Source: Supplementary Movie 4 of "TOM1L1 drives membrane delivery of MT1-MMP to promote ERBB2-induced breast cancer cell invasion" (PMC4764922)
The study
The authors ask what the trafficking adaptor protein TOM1L1 does in cells transformed by the oncogene ERBB2. They change TOM1L1 levels or delete parts of it, then test invasion, matrix degradation and the handling of MT1-MMP, a membrane-bound protease that cuts extracellular matrix.

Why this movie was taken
It is part of the analysis of MT1-MMP vesicle movement. 3T3-neu cells (mouse NIH-3T3 fibroblasts transformed with oncogenic ERBB2) carry mCherry-MT1-MMP, shown white on black, and sit on native gelatin. Three rows, one cell each: mock (empty retrovirus), TOM1L1 (overexpressed), and ΔGAT (TOM1L1 lacking its GAT domain). Left: live image with the cell outlined in white. Right: plot of randomly selected endosomes' tracks, all started at a common origin, axes in nm; 8, 10 and 7 tracks from top to bottom. Captured with a 100x oil objective, stated interval 230 ms for 1 min; the printed clock runs from 0 to about 57 s. Scale bar 10 µm.

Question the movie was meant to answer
How do MT1-MMP-containing endosomes move in each of the three conditions, and does their movement differ in speed, distance or direction?

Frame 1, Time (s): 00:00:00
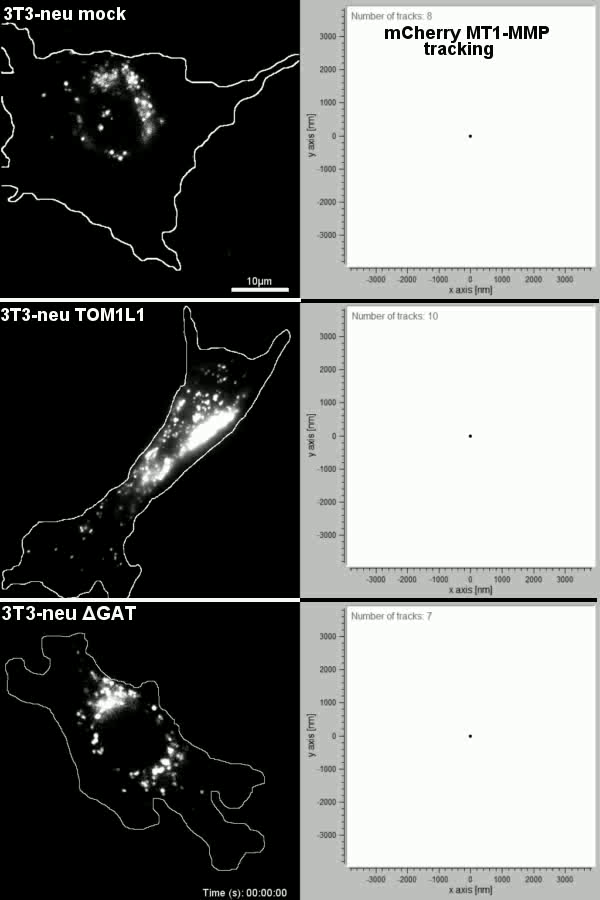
These fibroblasts, transformed by ERBB2, keep much of their matrix-cutting protease MT1-MMP inside membrane compartments. In other invasive cells, MT1-MMP is endocytosed from the surface, held in late endosomes and lysosomes, and returned to sites of matrix contact such as invadopodia. Kinesins and dynein carry these endosomes along microtubules in opposite directions, with pauses and tethering in between, so delivery depends on how often an endosome engages a motor and in which direction it runs. TOM1L1 is an endosomal sorting adaptor, and its GAT domain is known from related work to bind ubiquitin and Tollip. The experiment asks whether extra TOM1L1 changes this traffic and whether it needs GAT to do so.

At time zero, mCherry-MT1-MMP shows only where the stores lie. In the mock cell, endosomes ring a dark area, probably the nucleus, leaving most of the outlying cytoplasm nearly empty. The ΔGAT cell is similar, with clusters on opposite sides of the presumed nucleus. The elongated TOM1L1 cell has a dense central store, perhaps including Golgi, but also scattered endosomes reaching into both ends. That could reflect outward transport, or simply this one cell's shape and expression level. All tracks are still at their origin, so no movement has been measured.

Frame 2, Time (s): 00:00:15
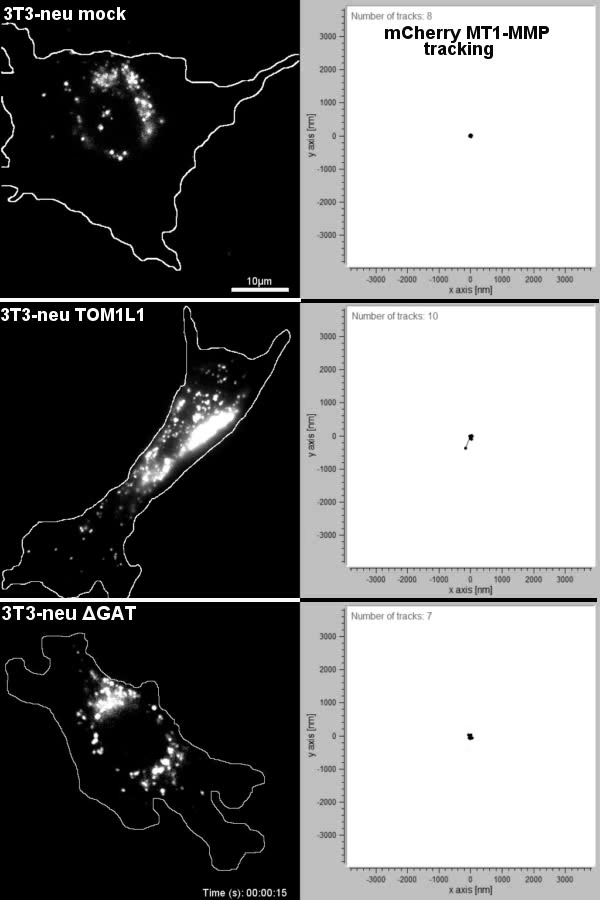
Most tracked MT1-MMP endosomes stay nearly in place in all three cells. In mock and ΔGAT, every track remains within roughly 100 nm of its start, little more than localization error plus the jiggling of an organelle confined by the cytoskeleton or tethered. The perinuclear stores keep their arrangement.

The interval is only a quarter of a second, one imaging step, since the clock's last field counts sixtieths. In the TOM1L1 cell, one of ten endosomes has moved about 0.4 µm in that step, while the other nine remain near the origin. A shift near 1.6 µm/s is fast for confined jiggling and suggests a motor, because purified dynein and kinesin-3 move at roughly 1 to 1.5 µm/s (PMC10662051). One step cannot show whether the path is straight. In the live image this appears to be a lone endosome already in the cell's outlying end, and it shifts away from the central store, roughly along the long axis where microtubules are probably aligned. One step by one endosome does not yet show that TOM1L1 increases transport.

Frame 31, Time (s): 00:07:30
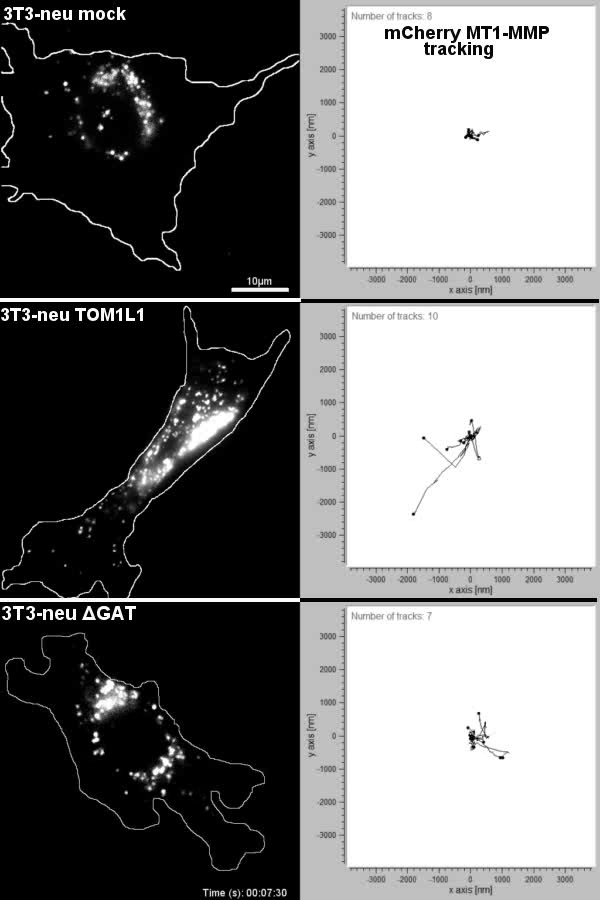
MT1-MMP endosomes in the TOM1L1 cell now make micrometre-scale runs, mixed with pauses and reversals. One advances nearly 3 µm, roughly along the cell's long axis, with a brief backtrack near 4 s, then stops by about 5.5 s. In the live image it is a lone endosome in the outlying end of the cell, heading still farther from the central store. That start-stop pattern suggests a motor-driven cargo detaching, or a brief tug-of-war between opposing motors. Another track turns sharply and shifts about 1.3 µm in half a second, over 1 µm of it in one quarter-second step. That exceeds 4 µm/s, faster than expected of a motor, so it is probably a tracking mislink. A third runs about 0.75 µm by 3 s, waits there until 5 s, then goes back toward its start, so a pause of seconds need not mean docking. A fourth is still creeping outward past 0.8 µm.

Mock endosomes remain confined; one strays about 0.6 µm and partly returns. ΔGAT endosomes are intermediate, with one reaching about 1.3 µm before slipping back, so some transport persists without GAT. The overall stores scarcely shift.

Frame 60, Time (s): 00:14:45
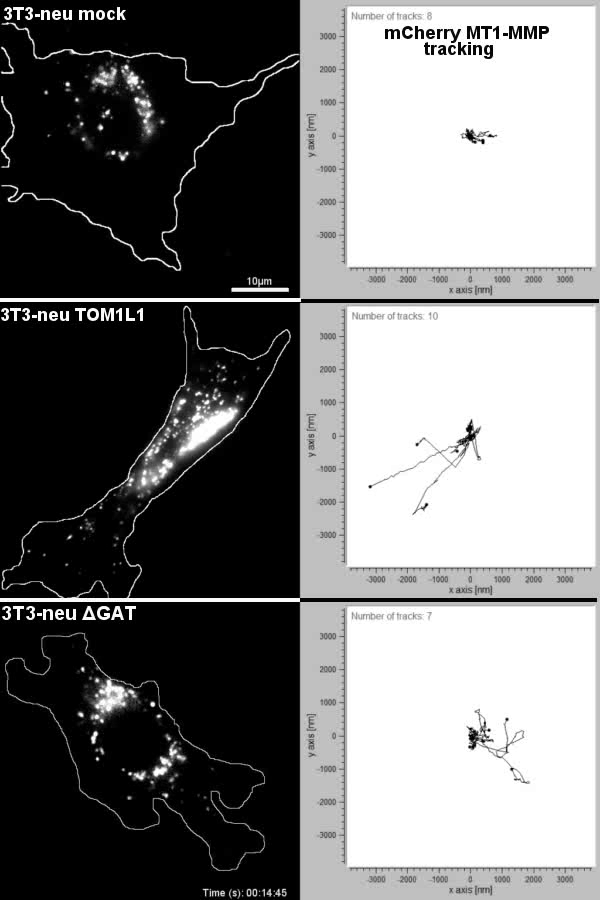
One MT1-MMP endosome in the TOM1L1 cell is now carried persistently in one direction, extending its track from about 0.85 to 3.5 µm. It advances at 0.3 to 0.6 µm/s without a clear reversal, slow but steady, probably motor-driven along a microtubule. The earlier long runner has instead reversed by about 0.5 µm and lingers in the cell's outlying end, so the motors or tethers acting on each endosome differ even within one cell. Most of the other tracks stay near their origins.

ΔGAT endosomes also make real runs, but these turn back: one reaches about 2.3 µm before retreating toward 1.6 µm, and another loops back and then heads off anew. Motor engagement therefore does not require GAT. Its loss might reduce persistence, but seven tracks from one cell cannot establish that. In mock, one endosome creeps to about 0.85 µm and partly returns, while the rest stay confined. Origin-centred tracks alone still cannot tell outward from inward transport for most of these endosomes.

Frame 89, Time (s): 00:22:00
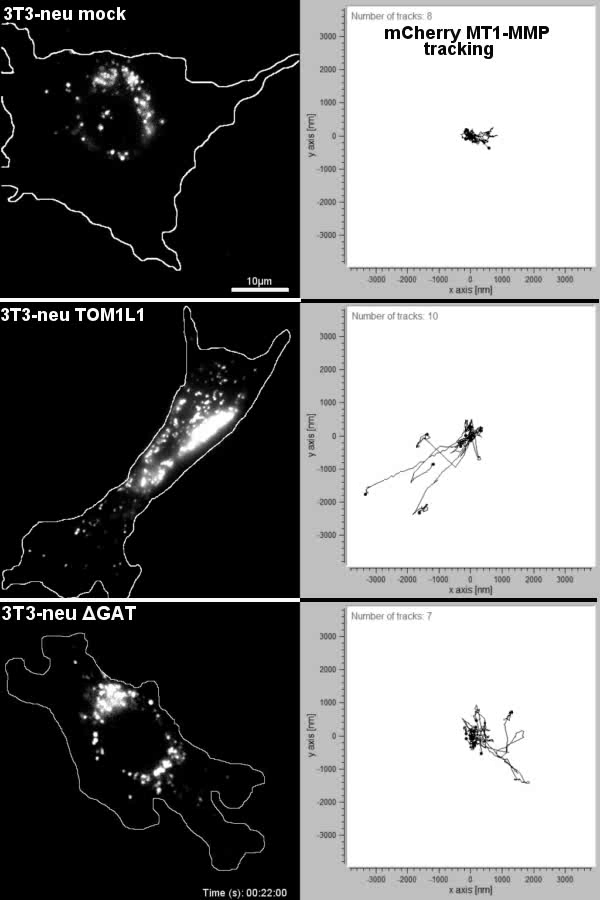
A third MT1-MMP endosome in the TOM1L1 cell makes a long excursion and comes partly back. Its track lengthens by about 1.4 µm between 18.5 and 19.5 s, then covers nearly 0.9 µm back by 22 s. Almost 1 µm of the outward leg falls in one quarter-second step, about 4 µm/s, faster than expected of a motor, so it may include a tracking jump to a neighbour. The slower return is in the range of motor transport, but it cannot by itself show kinesin and dynein taking turns on one cargo. The persistent runner has nearly stalled at about 3.8 µm, so long runs end here too. The three longest excursions all point toward the same end of the cell, consistent with aligned microtubules.

In ΔGAT, the endosome that reached 2.3 µm first retreats to about 1.3 µm, advances again to nearly 1.9 µm at 17 s, then runs back about 0.7 µm in half a second and rejoins the tangle near its start. At roughly 1.5 µm/s, that return is clearly fast transport without GAT. Another creeps to about 1.5 µm. Mock endosomes stay within about 0.8 µm, and the perinuclear stores in all three cells hold their arrangement.

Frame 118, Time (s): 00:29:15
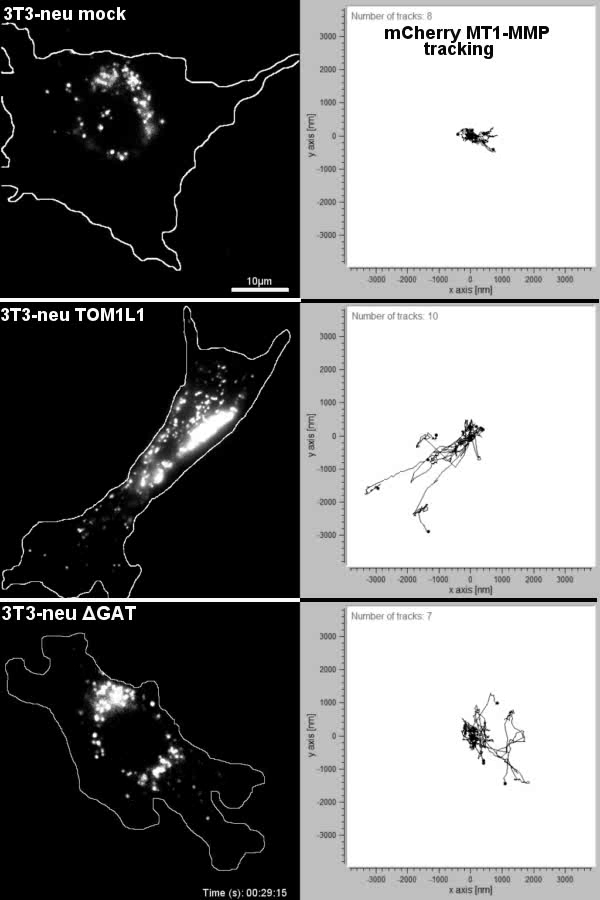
Motors re-engage MT1-MMP endosomes that had been waiting, so a pause here is not a final docking. In the TOM1L1 cell, the early long runner lingers 2.8 to 3 µm from its origin for most of the interval, then after 28 s covers about 0.7 µm in roughly a second along a new heading, probably by catching a different microtubule. The persistent runner backs up about 0.4 µm, and another endosome reaches about 1.5 µm along the shared axis.

ΔGAT endosomes also show motor-like bursts. One leaves the origin cluster and reaches about 1.4 µm by 27.25 s; another, after drifting back from its earlier turn, travels nearly 0.9 µm between 28 and 29 s, with its fastest half-second a little above 1 µm/s. Motor-range speed is therefore possible without GAT. Headings are more scattered than in TOM1L1, which could reflect GAT loss or merely this broader cell's microtubule layout. Mock endosomes stay within about 0.9 µm.

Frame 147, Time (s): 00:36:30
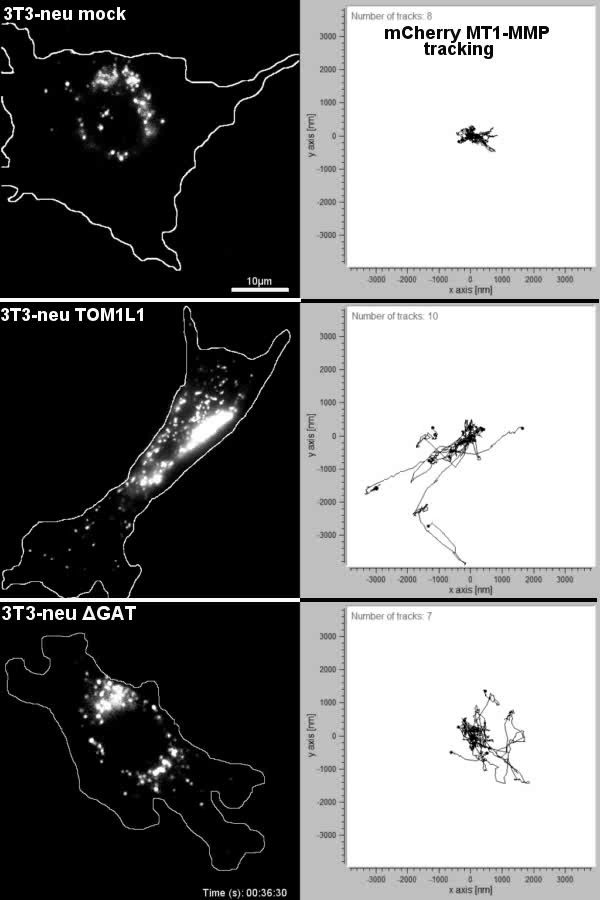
Opposing motors, probably kinesin and dynein, seem to take turns on the same MT1-MMP endosome in the TOM1L1 cell. The early long runner covers another 1.5 µm between 29.25 and 30.25 s, peaking near 2 µm/s, and ends roughly 3.8 µm from its origin. It pauses, backs up about 0.5 µm, pauses again, then runs back about 1.2 µm between 35.5 and 36.5 s along a nearly parallel path, again with a burst near 2 µm/s. Such retracing suggests it reuses one microtubule or a neighbouring one, so much of this travel yields little net displacement.

A different endosome in this cell creeps at about 0.2 to 0.3 µm/s to 1.65 µm, opposite to the earlier excursions but still near the long axis. In the live image it lies in the same outlying end and is moving toward the cell body. TOM1L1 cargo is therefore not sent only outward, and the earlier one-sidedness partly reflected which endosomes had moved.

In ΔGAT, one endosome makes a short excursion to about 0.8 µm in a new direction, while one that had gone out to 1.8 µm comes back to about 0.8 µm. Mock endosomes remain confined.

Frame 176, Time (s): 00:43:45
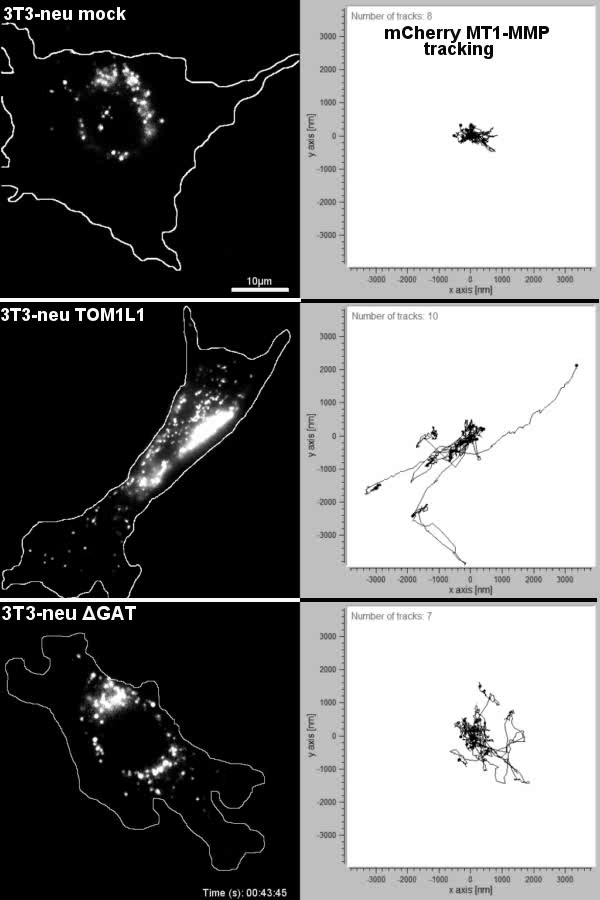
One MT1-MMP endosome in the TOM1L1 cell keeps the same heading through repeated stops, so pausing does not reset its direction. It extends its track from about 1.65 to 4 µm without a clear reversal, and in the live image it moves from the cell's outlying end toward the cell body. It covers about 0.6 µm by 37.75 s, nearly halts until 40 s, covers about 1.1 µm in the next 1.25 s, pauses, then advances again. The average is only about 0.35 µm/s, but within the burst it exceeds 1 µm/s, as expected of a motor. Inward travel makes dynein the likelier motor in a fibroblast, although no motor is labelled. Probably the same motor type re-engages, or never fully detaches, on an aligned microtubule. The "creep" I described earlier may likewise have been an average of runs and pauses.

The early long runner completes its return by about 39 s and stays about 3 µm from its origin, within roughly 0.1 µm of where it had waited before 28 s, perhaps a microtubule crossing or tethering site.

ΔGAT endosomes make only short moves, one edging to about 1.6 µm, while mock endosomes remain confined.

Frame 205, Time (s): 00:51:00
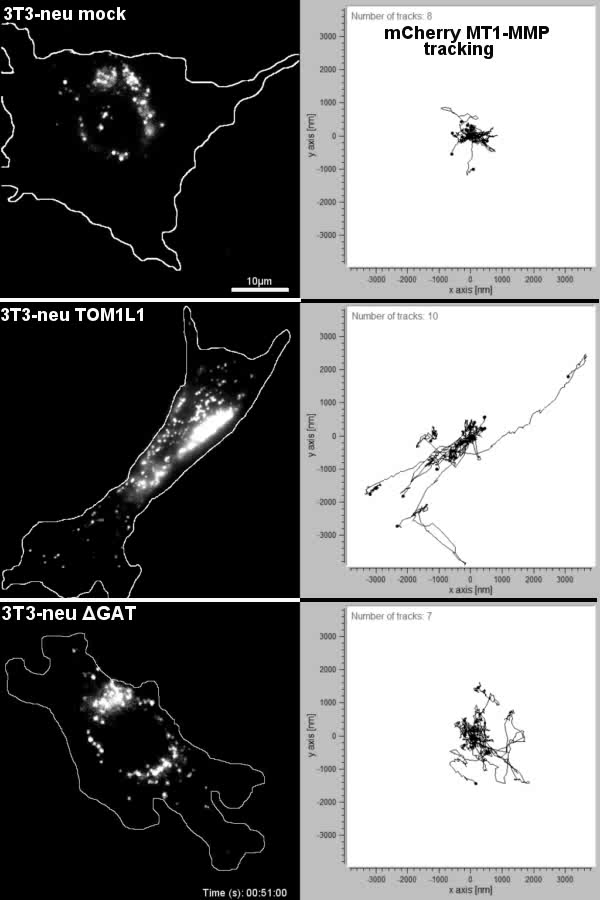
Mock endosomes can engage transport machinery after all. One MT1-MMP endosome reaches about 1.2 µm from its origin by 46 s, then turns back; in the live image a lone endosome beside the perinuclear ring moves away from it and returns in step with this track. Another moves about 1.2 µm in a different direction by 47.5 s and then stalls. Both paths are fairly straight, so motors probably drove them, and my earlier description of mock cargo as confined reflected a quiet period. The difference between cells may therefore lie in how often or how far endosomes run, rather than whether they can.

In the TOM1L1 cell, the endosome that had kept its heading stops near 4.4 µm around 46 s, waits nearly 3 s, then backs up about 0.8 µm by 51 s, so even this cargo is not committed to one direction. The early long runner advances about 0.6 µm and pauses again, while another endosome reaches about 2.8 µm by 47.75 s and lingers.

In ΔGAT, one endosome reaches about 1.4 µm in a gradual arc, still within the range of earlier excursions. The perinuclear stores hold their arrangement in all three cells.

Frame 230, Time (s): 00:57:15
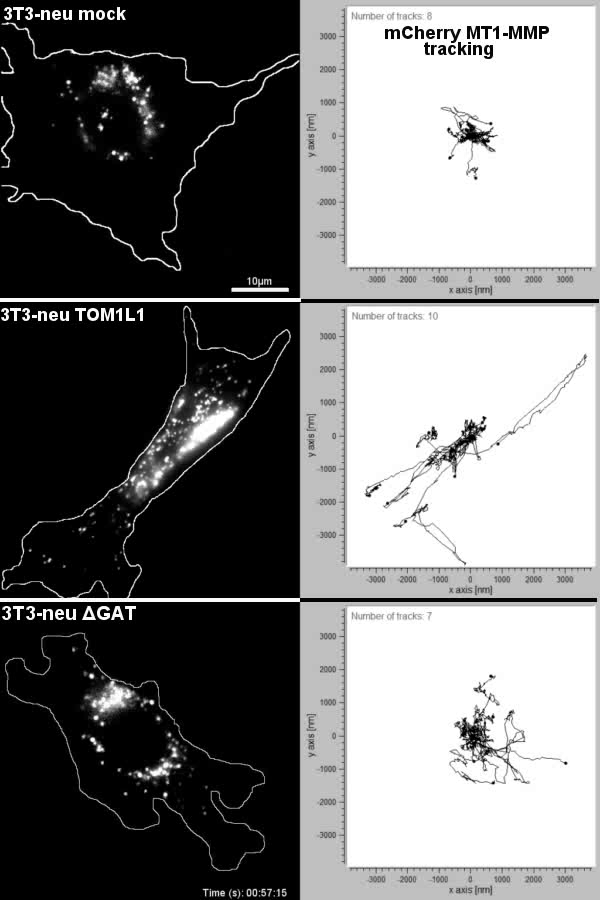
Motors carry the far-travelled MT1-MMP endosome in the TOM1L1 cell most of the way back. Its track falls from about 3.6 to 0.9 µm from the origin by 57.25 s, closely alongside its outbound path. The live image shows this return leading from nearer the cell body back into the cell's outlying end, the reverse of its earlier inward trip. It averages about 0.5 µm/s, with a burst near 2 µm/s between 54.5 and 55 s, so the opposing motor probably used the same microtubule or a parallel one. Distance travelled and lasting displacement are therefore quite different measures, even with extra TOM1L1. Another endosome in this cell stretches to about 3.5 µm by 55.25 s before backing up.

In ΔGAT, one endosome leaves the tangle around 53 s and reaches about 3.1 µm without a clear reversal, averaging about 0.5 µm/s and still advancing. This is the cell's farthest excursion and weakens my suggestion that losing GAT limits persistence. One mock endosome also covers about 1.3 µm in the last 2 s, peaking near 1 µm/s.

Speeds overlap, then, although the fastest bursts and the longest, most axially aligned runs are in TOM1L1 and the shortest excursions are in mock. Cell shape, endosome sampling and single cells leave the cause open, and nothing here shows delivery to the surface.

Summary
ERBB2-transformed fibroblasts store MT1-MMP in endosomes that mostly jiggle in place, probably tethered or confined, with occasional runs that motors probably drive along microtubules. In the TOM1L1 cell, micrometre-scale runs appear by 7.5 s. One endosome advances steadily to about 3.8 µm by 22 s. Another runs farther into the cell's outlying end, lingers, travels on to about 3.8 µm by 30.25 s, then returns to its earlier pause site by about 39 s. A third starts in that same end, moves toward the cell body through several pauses to about 4.4 µm by 46 s, then retraces most of its path outward by 57 s. ΔGAT endosomes also run and turn back, reaching about 2.3 µm by 10 s and about 3.1 µm at the end. Mock endosomes stay within about 0.9 µm until roughly 44 s, when a few move 1 to 1.3 µm. Meanwhile the perinuclear stores keep their arrangement, so individual cargoes shuttle while the overall distribution barely changes. In other work, vesicles carrying purified kinesin and dynein show the same runs, pauses and reversals (PMC10662051), and kinesins carry MT1-MMP vesicles (PMC9355896); no motor is labelled here.

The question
Partly answered. MT1-MMP endosomes travel farthest in the TOM1L1 cell (about 4.4 µm), less far in ΔGAT (about 3.1 µm) and least in mock (about 1.3 µm). The fastest half-second bursts are near 2 µm/s in TOM1L1, 1.5 µm/s in ΔGAT and 1 µm/s in mock, leaving out two TOM1L1 steps near 4 µm/s that may be tracking jumps. Running more often, longer or faster could each explain the difference; mean speeds were not measured. TOM1L1 tracks mostly follow the long axis in both directions, while ΔGAT tracks scatter. The plots alone cannot separate outward from inward transport, but two long TOM1L1 tracks can be matched to endosomes in the live image and show both. All distances follow the plot axes; tracks matched to live endosomes suggest these read about one and a half times larger than the mock panel's scale bar, so absolute distances and speeds may be about a third lower. One differently shaped cell per condition and 7 to 10 tracks cannot establish cause or a GAT requirement.

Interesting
1. A TOM1L1-cell endosome travels toward the cell body and then back out along nearly the same path, between about 33 and 57 s. Opposing motors may share one cargo and microtubule. The retracing and its direction are clear; the mechanism is only likely. Test: label microtubules, and acutely inhibit dynein or kinesin-1 during tracking.

2. One TOM1L1-cell endosome waits about 3 µm from its origin before 28 s, makes a round trip, and by 39 s is back within roughly 0.1 µm of that spot, where it stays about 6 s. The site could be a microtubule crossing, an ER contact or an actin tether. Confidence in the return is good but in a special site low, since this is one endosome. Test: co-image microtubules, ER and actin, and compare return frequency with simulated tracks.

3. Mock endosomes are quiet for about 44 s, then several run within the last 14 s. Motor engagement may switch on intermittently, perhaps through local signalling. Confidence is low: eight tracks could cluster by chance. Test: record many cells for several minutes, test run timing for clustering, and image a Rab or calcium reporter alongside.

